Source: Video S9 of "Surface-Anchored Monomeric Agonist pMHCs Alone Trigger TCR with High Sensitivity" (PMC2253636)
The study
The authors use artificial antigen-presenting surfaces (lipid bilayers, plastic) and real antigen-presenting cells to ask what is needed for peptide-MHC to trigger the T cell receptor, including the roles of adhesion and the T cell actin cytoskeleton.

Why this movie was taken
It is the untreated control for a companion movie in which the T cells were pretreated with the actin-depolymerizing drug cytochalasin D. A layer of CH27 cells (mouse B-cell lymphoma, used as antigen-presenting cells), pulsed for 1 h with 1 μM FITC-labelled MCC agonist peptide, was attached to poly-L-lysine-coated cover glass. Primed CD4+ T cells from AD10 TCR transgenic mice, loaded with the calcium dye fura-2, were then introduced. Single panel; pseudocolor shows intracellular calcium (fura-2 340/380 nm ratio). No color key is printed; blue is probably low and red high. Methods give 5-s intervals, a 40× objective and 25 °C for calcium imaging; playback is 50 times real time. No clock or scale bar.

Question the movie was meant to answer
What happens, if anything, to calcium levels in untreated T cells introduced onto peptide-pulsed CH27 cells, and how does it vary over time and between cells?

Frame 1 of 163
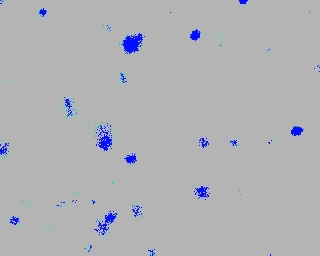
The T cells are at rest here, arriving over a carpet of antigen-presenting cells they have barely begun to inspect. Each AD10 T cell carries one receptor specificity, for MCC peptide held in the MHC class II of CH27 B-lymphoma cells. From other work, a receptor that binds this agonist is phosphorylated by Lck and recruits ZAP-70 and LAT. PLCγ1 then makes IP3, which empties the ER calcium store, and STIM-Orai channels open in the plasma membrane to sustain the rise that drives NFAT. Fura-2 reports that calcium, and only the T cells were loaded, so the CH27 layer beneath is present but unseen.

The movie asks whether T cells with intact actin, able to adhere and push their membrane against a real presenting cell, trigger, and how uniformly.

At this moment, every clearly filled cell sits at what is probably the low end of the ratio scale, so no T cell is visibly signalling. The compact, solid bodies are probably T cells already near the layer. The speckled or smeared ones are probably still sinking or drifting, since weak or out-of-focus dye gives a patchy ratio; the few stray higher-ratio pixels at their edges are likely noise rather than local calcium release.

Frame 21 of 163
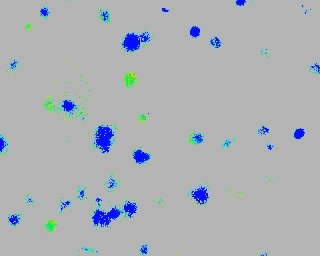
The first T cells are starting to flux calcium, each on its own schedule. The clearest responder, a faint, patchy cell in the first frame, made two false starts: it edged up around frames 5-7 and fell back by 9-10, then reached mid-range at 11 and sagged over 12-14. Only from frame 15 did it rise to stay, and it now reaches higher values in places, about 30 s later. The false starts could be brief receptor signals too weak to open Orai channels for long, or noise in a weakly filled cell. A second cell near the lower left switched faster, from low to mid-range between frames 18 and 21, about 15 s, as expected once IP3 empties the stores and Orai channels open.

Most compact cells stay low despite being settled, so arrival alone is not enough; they probably have not yet formed a productive contact with a CH27 cell. Many speckled bodies have filled in, consistent with cells still settling. The faint scattered mid-range signal around one low cell is too sparse to call a response.

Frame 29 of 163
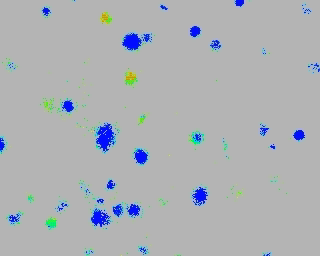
A third T cell, near the top of the field, has now triggered and joined the earlier two. It reached a mid-range ratio at frame 22, fell back by 24-25, then climbed again from 26 to one of the highest ratios in the field at 29, about 20 s for the second rise. The first responder also climbed further, which suggests store release is now backed by Orai entry. The lower-left cell stayed mid-range, so plateau height differs between cells. A small, weakly filled cell just above it may be starting, but two frames are too few to be sure.

All three responders dipped together around frame 24. Unconnected cells should not lapse in step, so part of that dip may be a ratio fluctuation rather than paused signalling.

The compact cells stay low. One lost its pointed projection and rounded up, and a neighbouring pair separated, so some non-responders are still moving, perhaps without a stimulatory contact.

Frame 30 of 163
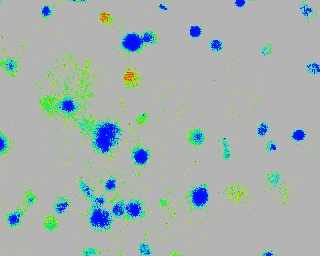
The T cell population has not changed its signalling state in these 5 s. The two strongest responders, the first cell to flux and the one near the top of the field, hold high ratios with a few more pixels toward the top of the scale. That fits calcium entry sustained after store release, but a one-frame gain is within flicker. The lower-left responder stays mid-range, and the compact cells keep low cores, so none of them has newly triggered.

Low-to-mid-range haloes appear around nearly every cell at once, along with faint patches between them. Separate T cells would not flux in unison, so more dim pixels probably passed the display threshold after a light or focus change. Some patches may be thin or out-of-focus T cells, or weak emission from the CH27 layer or its FITC-peptide.

The small cell above the lower-left responder therefore remains undecided, and mid-range ratios in faint bodies are poor evidence of triggering.

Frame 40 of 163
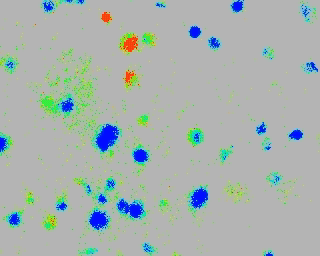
A compact, well-filled T cell that had stayed at rest has now triggered, giving the cleanest calcium rise so far. The cell, near the top of the field, was low at frame 30, weakening by 32 and mid-range throughout at 33, then climbed to a high core by 40. That fast step and slower climb, about 35 s, fits store release followed by Orai entry, though the ratio cannot separate the two. Its delay suggests the quiet cells can respond but are waiting for a productive contact.

Its smaller neighbour rose at the same frame but stayed mid-range. The pair may share a CH27 cell, or light from the larger cell may contaminate the smaller one's ratio.

The topmost responder stayed high and the first kept a high region, so signalling is sustained. The lower-left responder remains mid-range, and most other compact cells remain low. The faint mid-range patches persist without climbing, favouring background over T cell signalling.

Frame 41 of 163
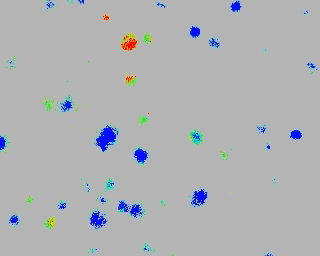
The T cells' signalling state is essentially unchanged over these 5 s. The newest responder, the compact cell near the top of the field, keeps a high ratio across most of its body, so its calcium has not fallen back after the rise. The topmost and first responders keep high pixels and the lower-left one stays mid-range, while most compact cells remain low.

Nearly every cell lost its rim at once, and the faint patches between cells disappeared. Separate T cells would not change together like this, so dim pixels probably dropped below the display threshold after a light or focus shift, which strengthens the background reading of those patches. The newest responder's small neighbour stays mid-range even without the halo between them, making stray light a weaker explanation and its own calcium rise more likely.

A small cell in the lower cluster moved slightly above the bottom of the scale, but one frame is within flicker.

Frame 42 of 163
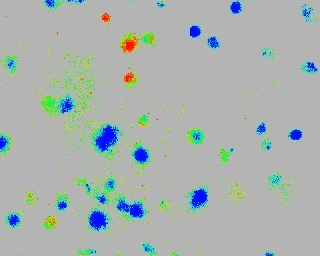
The T cells have not changed their signalling state in this 5 s step: the responders keep their calcium up and the quiet cells stay at rest. The compact responder near the top of the field still has a high core, as do the topmost and first responders, so entry through Orai channels is probably still balancing the pumps that clear calcium. The lower-left responder and the newest responder's small neighbour remain mid-range.

The mid-range rims and faint patches are back around nearly all cells at once, reversing the previous frame's loss. Low cores persist inside those rims, so this is again dim signal crossing the display threshold, not a shared calcium wave. The patches are clustered, which suggests real faint sources, perhaps CH27 cells or out-of-focus T cells.

The small lower-cluster cell that seemed to edge upward shows low pixels in its centre again, so that hint was flicker.

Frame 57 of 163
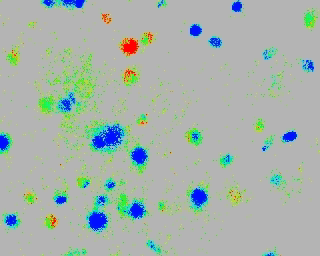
The T cells are now being recruited faster: four that were at rest or barely above it switched on within these 75 s, each at its own time. A small cell toward the right went from low to mid-range between frames 47 and 49. The cell near the left edge climbed more gradually, from about 49, and now has some high pixels. A lower-cluster cell stepped up at about 56, and one near the upper right jumped only after 55. Such staggered steps fit separate contacts reaching threshold, not a shared signal.

The compact responder filled out to a high ratio by 47-49 and has held it, so Orai entry is probably sustained. Its neighbour and the lower-left responder gained high pixels, supporting real signalling in both. The first responder fell from about 51 to mid-range by 57, so its calcium has dropped while staying well above rest. The topmost responder has faded, but what remains still reads high, so it shows dye signal being lost or moving out of focus, not falling calcium.

One small right-of-centre cell drifted from mid-range toward low. The large central body resolved into two lobes, probably two cells, and one low cell on the right elongated and moved; both stayed quiet, so movement alone does not trigger.

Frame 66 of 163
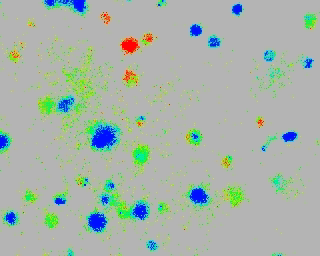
Another settled, well-filled T cell has triggered, this time abruptly. The cell just below the central pair was low throughout at frame 62 and low-to-mid across its whole body at 63, so the first rise took no more than about 5 s; it has edged only slightly higher by 66. Its position barely changed, so a cell can sit quietly for minutes before its receptors trigger. A whole-cell step this fast fits IP3-driven store release, much like the compact responder's first step. A small cell to its right rose more gradually, from low-to-mid at 57 to partly high by 65-66, and the small responder farther right also climbed.

Signals diverge after onset: the compact responder near the top stays high, while the lower-left one lost its high pixels by 66 and settled at mid-range, perhaps through weaker receptor signalling or faster clearance by calcium pumps. The first responder went the other way: it lay at mid-range until about 62, then became partly high again by 64-66, so its earlier fall was a trough rather than the end of signalling.

The central pair drew into a more compact outline, and an elongated cell near the bottom rounded up, yet both stayed low, so shape change again occurs without triggering.

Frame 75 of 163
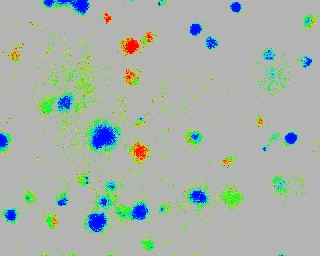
The T cell just below the central pair has moved into a strong calcium response. After its one-frame first step it hesitated for only about 15 s, to frame 66, then rose without a break from 67 to a high core at 75, about 40 s. The fast first step followed by a slower climb fits store release and then growing Orai entry, though stronger receptor signalling as the contact matures would look the same. The compact responder climbed straight through after its first step, so the hesitation is not obligatory.

A small cell at the bottom of the field has probably just triggered: low through 73, it is mid-range throughout at 75, a change larger than its earlier flicker. The lower-left responder regained high pixels on one side from about 72, so its earlier decline was reversible, perhaps a fluctuating contact or partial calcium oscillation.

The compact responder near the top keeps its high core. The elongated cell on the right rounded up yet stayed low, like the central pair and most large quiet cells, so recruitment remains incomplete.

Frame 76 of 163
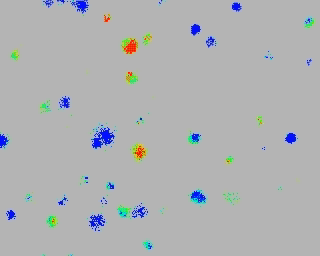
The T cells' signalling state has probably not changed in these 5 s. The compact responder near the top and the cell just below the central pair keep high cores, and the topmost small responder stays high, so their calcium is still up, presumably held by Orai entry. Most quiet cells remain at the bottom of the scale.

Nearly every responder reads somewhat lower at once, while quiet cells lose their rims and the patches between cells vanish. Unconnected cells would not clear calcium in step, so this is probably another light or focus shift rather than a shared fall in signalling.

The small bottom cell, reported as probably triggered at 75, has slipped to low-to-mid and should be treated as undecided. The central pair shows two lobes again, so its earlier drawing together was probably at least partly dim signal filling the gap, and is weak evidence of shape change.

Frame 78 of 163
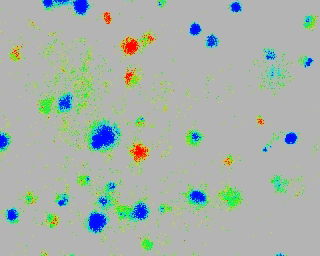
The T cells that had already triggered are sustaining their calcium, and no resting cell has clearly joined them in these 10 s. The responder just below the central pair returned to a nearly uniform high ratio at frame 77, while dim signal was still suppressed across the field, so its strong response is real and its dip at 76 was brief or noise. The compact responder near the top stays high, consistent with Orai entry still outpacing clearance. The small bottom cell also returned to mid-range at 77 and held it, which makes its triggering probable again.

At 78, rims and faint mid-range patches reappeared around and between cells together, most likely a light or focus change rather than a shared calcium wave. New mid-range pixels in faint cells are therefore weak evidence of signalling. The central pair and other large quiet cells keep low cores within those rims, so they remain untriggered.

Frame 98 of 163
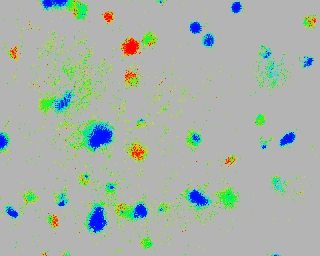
Another resting T cell has triggered while earlier responders begin to waver. The cell at the top edge, beside its quiet neighbours, was low through frame 86, low-to-mid throughout at 87 and mostly mid-range by 98. A whole-cell step within one 5-s frame fits store release, and its neighbours' silence argues against a spreading signal. The small cell at the bottom has stayed mid-range or above, so its triggering now looks real.

The compact responder near the top dipped: its solid high core broke into mixed mid-range and high at about 82-84, then rebuilt by 89. The cell below the central pair stayed fully high through that dip, so it was specific to the compact cell and marks the first wobble in its plateau, probably a short imbalance between Orai entry and pump clearance. The small responder on the right fell from high to mid-range between 89 and 94 and stayed there. The cell below the central pair held high for over 1.5 min, then lost part of its high core by 98, too recently to call a decline.

A small low cell joined the large one below it, and several others elongated, all without triggering. Movement and T cell-T cell contact are therefore not enough.

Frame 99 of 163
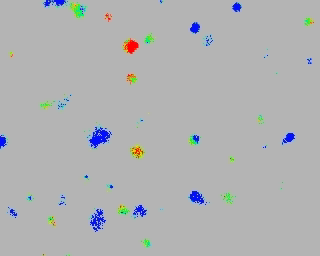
The T cells have probably not changed their signalling state in these 5 s. The compact responder near the top keeps a high core, so its calcium is still raised several minutes after triggering, presumably by continued Orai entry. The cell below the central pair still mixes high and mid-range pixels, neither regaining its full core nor clearly falling. The newest responder, at the top edge, stays mostly mid-range, with a lower ratio on the side away from its quiet neighbours, so its modest rise persists.

Quiet cells lose their rims and thin to speckles while the patches between cells vanish, the same field-wide loss of dim signal seen at frames 41 and 76, not a change in calcium. With it gone, several small lower-left cells show only low cores, so their mid-range surrounds were not triggering. A small, weakly filled responder right of centre drops from partly high to mid-range, but one frame in so few pixels cannot establish a decline.

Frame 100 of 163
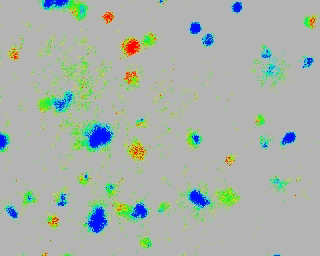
The T cells have not changed their signalling state in these 5 s. The compact responder near the top keeps its high core, and the topmost small responder also stays high, so calcium entry is probably still matching clearance. The cell below the central pair remains a mix of mid-range and high, neither recovering fully nor continuing down. The small, weakly filled responder right of centre shows high pixels again, so its drop at frame 99 was flicker, not a decline.

Dim signal has returned across the field, bringing back rims and scattered patches, while the large quiet cells keep low cores and so remain untriggered. Many responders and rims are lopsided, but the higher side faces different ways in different cells, so one shared shift between the two fura-2 exposures does not explain it. Overlapping faint neighbours, cell tilt or cell motion between exposures are likelier than calcium entering at a contact. The uneven ratio across the newest responder at the top edge should therefore not be read as a gradient inside that cell, although its overall modest rise persists.

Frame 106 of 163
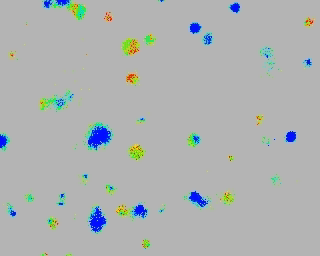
The compact responder near the top is coming down from its high calcium plateau for the second time. Its high core had been intact since recovering from the brief dip near frame 83; it broke up at 103-104 and was mostly mid-range by 105-106, a fall of about 15-20 s. Clearance by plasma-membrane and ER pumps is therefore outpacing entry, probably because Orai current weakened through fading receptor signalling or calcium-dependent inactivation. It remains well above the quiet cells, so this could be a lower plateau or a trough in an oscillation, and the earlier dip favours the second.

The cell below the central pair also lost its high pixels by 104-105, supporting its earlier hint of decline. Both falls precede the field-wide loss of dim signal at 106, and the faint responder just below the compact one stays high, so the decline looks cell-specific despite the similar timing.

The elongated cell on the right rounded up again without triggering, and the large quiet cells remain at rest.

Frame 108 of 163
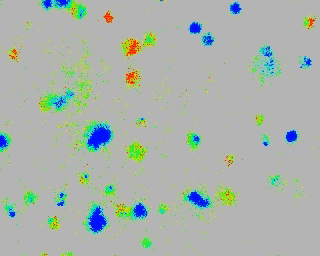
The compact responder near the top has regained much of its high calcium, so its fall at 105-106 did not end its signalling. Its high region is more solid on one side at 107 and still present at 108, with mid-range ratio around it, so it has not refilled to the full high core it had before. Recovery within 5-10 s would fit renewed Orai entry, though a measurement fluctuation is possible. A one-sided pattern is not evidence of local entry here, because responders are lopsided in different directions.

The cell below the central pair behaves differently: it lost its remaining high pixels by 107 and stays mid-range at 108. The early lower-left responder is falling too, with almost no high pixels left by 107-108. Other responders, including the topmost one and the first to flux, hold their ratio, so these declines are not field-wide. Calcium clearance has probably overtaken weakening entry in both cells, yet both remain well above rest.

Rims and patches return across the field only at 108, after the compact cell's recovery, so dim background does not explain it. The large quiet cells keep low cores and remain untriggered.

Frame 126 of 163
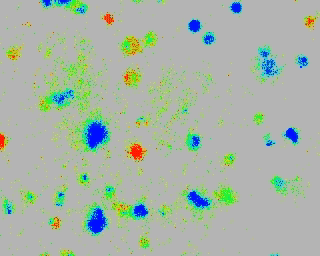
Three triggered T cells dip and recover together while recruitment continues. The compact responder near the top fell to mid-range at 110-112, the cell below the central pair bottomed out at 109-111 and the early lower-left responder at 111-115. The first two were high again by about 120 and the third partly high by 122-126. The topmost responder stayed high and the small one right of centre was falling as they rose, so a field-wide shift does not explain this; separate oscillations that happened to align are likelier. They then part: the compact cell is mostly mid-range by 126 while the cell below the pair is still high. In T cells, oscillations can arise from a delay between store depletion and store-operated entry [PMC10641176]; fluctuating contact is also possible.

A previously quiet cell at the left edge stepped from low to mid-range between frames 109 and 110, was partly high by 114 and high at 117. That rise of about 35-40 s again shows a fast step, then a slower climb.

Near the upper right, a diffuse mid-range haze has gathered into a speckled, lower-ratio body, probably a T cell settling into focus. Dim mid-range signal therefore need not mean raised calcium. The other large quiet cells remain low.

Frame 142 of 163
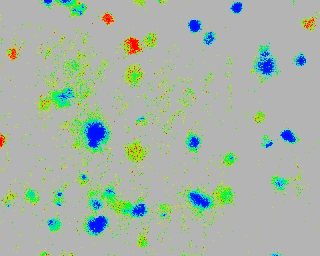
The triggered T cells now cycle their calcium out of step, and one comes down close to rest. The compact responder near the top sat mostly mid-range from about frame 126 to 139, turned partly high at 140 and is largely high at 142. The cell below the central pair held high to 133, dipped at 135-137, was high again at 138-141 and is mid-range at 142. These opposite swings rule out a purely field-wide shift and favour cell-specific changes in the balance of Orai entry and pump clearance, though changing contacts could also drive them.

The early lower-left responder lost its high pixels by 130, reached a low-to-mid trough at 137-139 and is still there. It has come back from two shallower troughs, so this may be another one, although weakening receptor signalling is possible.

The body settling near the upper right is solidly filled by 130 and clearly low. While faint it read mid-range, so this is a resting cell coming into view, and mid-range ratios in other faint bodies are suspect. A compact cell right of centre, low-to-mid for much of the movie, filled to a low core by about 131.

Near the bottom, a small cell separated from the large one it had joined; both remain low. The other large quiet cells are also still untriggered.

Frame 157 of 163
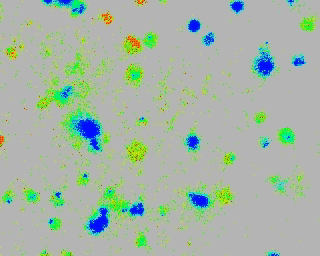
A long-quiet T cell on the right has finally triggered. It had elongated and rounded repeatedly without responding, and was still low at frame 150. At 151 it was low-to-mid throughout, a step of no more than about 5 s, and it has held that modest rise to 157. The fast step fits store release. It had rounded up by 143-144, some 35-40 s before the step, so it may have stopped on a CH27 cell carrying enough peptide and then needed time to trigger; earlier rounding without a response means rounding alone is not the cause. Its earlier silence was not an inability to flux.

The established responders still vary. The compact cell near the top fell to mid-range by 149-153 and partly recovered at 155-156, while the cell below the central pair was partly high at 149-152 and mid-range from 153. The upper-right responder has lost its high pixels.

The early lower-left responder returned to mid-range by 151-152, so its deep fall was another trough, not the end of signalling. The central pair stretched apart and the small cell near the bottom rejoined its large neighbour, yet all keep low cores.

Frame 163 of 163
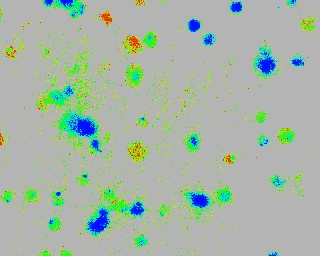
The T cells that have triggered keep adjusting their calcium as the movie ends, about 13.5 min in, while many still rest. The long-quiet cell on the right climbed on to mid-range, about a minute after its first step, so its triggering is now secure. A compact cell right of centre was solidly low at 156-158, and its low core shrank inside a low-to-mid body from about 160. It had looked much the same earlier in the movie before filling in low, so this may be renewed weak signalling or a change in dye signal, not a clear new recruit.

Earlier responders move in different directions. The cell below the central pair was partly high at 162 but mostly mid-range again at 163, and a small one right of centre turned partly high from about 161. The small bottom cell fell to low-to-mid from about 159. The faint cell beside the large quiet one dipped again, as it has before. The compact cell near the top keeps a partly high region.

Untreated T cells thus flux, but at separate times, to different heights and incompletely: the large quiet cells never responded. Unequal contacts or peptide density probably explain this; actin's role needs the cytochalasin D movie.

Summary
AD10 T cells read MCC peptide on CH27 cells through their receptors. From other work, receptor signalling through Lck, ZAP-70 and PLCγ1 makes IP3, which releases stored calcium, and Orai channels then sustain the rise. Fura-2 reports only the calcium, not these steps or the unseen contacts.

At the start, every well-filled T cell was at rest. The first faint responder made two false starts within 70 s and then rose to stay; others joined over the next minute or two. The clearest early response began at about 160 s (frame 33), when a compact cell near the top stepped to mid-range, reaching a high core by 190-200 s. The cell below the central pair stayed low for 5 min, stepped up within one frame, hesitated about 15 s, then climbed to high at about 6 min. Both later fluctuated between mid-range and high, at first together and then out of step. A long-quiet cell on the right triggered only at about 12.5 min. Several large cells never responded in 13.5 min.

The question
Untreated T cells raise calcium, often strongly and for minutes, but at separate times and incompletely. The movie answers this clearly for the well-filled cells: compare frames 1, 41 and 76 for onset, and frames 106 and 163 for fluctuating but still raised calcium. In five of them (frames 33, 63, 87, 110 and 151) the whole cell left rest within one 5-s frame. What followed differed: three climbed to high over roughly another 30-60 s, while the top-edge and right-hand cells stayed modest. Sustained onsets ranged from about 1 min to over 12 min. The strongest plateaus reach the top of the display scale, so their true peaks are hidden.

The companion control on bilayers without peptide-MHC stays at the bottom of the scale throughout, so the high ratios here are not a routine drift. So do the cytochalasin D-treated cells of the companion movie, consistent with a need for T cell actin, although whether display settings match is not stated.

The responding fraction is answered only partly. Faint cells have noisy ratios, and dim signal reads mid-range whatever the cell is doing: a haze near the upper right read mid-range until it filled in, by frame 130, as a clearly low cell. Late, modest rises in faint bodies are therefore uncertain. Without visible CH27 contacts, delay cannot be separated into searching and triggering.

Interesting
1. The first step is all-or-none and fast, but the climb after it varies. Store release followed by a variable amount of Orai entry, or a maturing contact, could explain this. The step is fairly certain, its cause is not. Calcium-free medium or an Orai blocker should spare the step and remove the climb if the climb depends on entry.

2. Two strong responders and the early lower-left one dipped near frame 110 and recovered over the next minute, then the two strong ones moved apart (frames 126-142). Others did not follow the dip, so it is not a field-wide shift. This suggests cell-specific oscillation that aligned by chance, or intermittent contact; I am moderately sure. In other work T cells conjugated to B cells showed calcium oscillations more often than lone ones [PMC7084896]. Imaging calcium with a membrane or ZAP-70 reporter would tell whether contact or receptor signalling falls first.

3. The largest bodies stayed low, even beside fluxing neighbours (frames 76 and 106). They may be T cell clumps out of reach of CH27 cells, or unresponsive or differently loaded cells. Their silence is clear, the link to size tentative. Adding ionomycin would test the dye and calcium range, thapsigargin would test stores and entry, and labelled CH27 cells would show contacts.

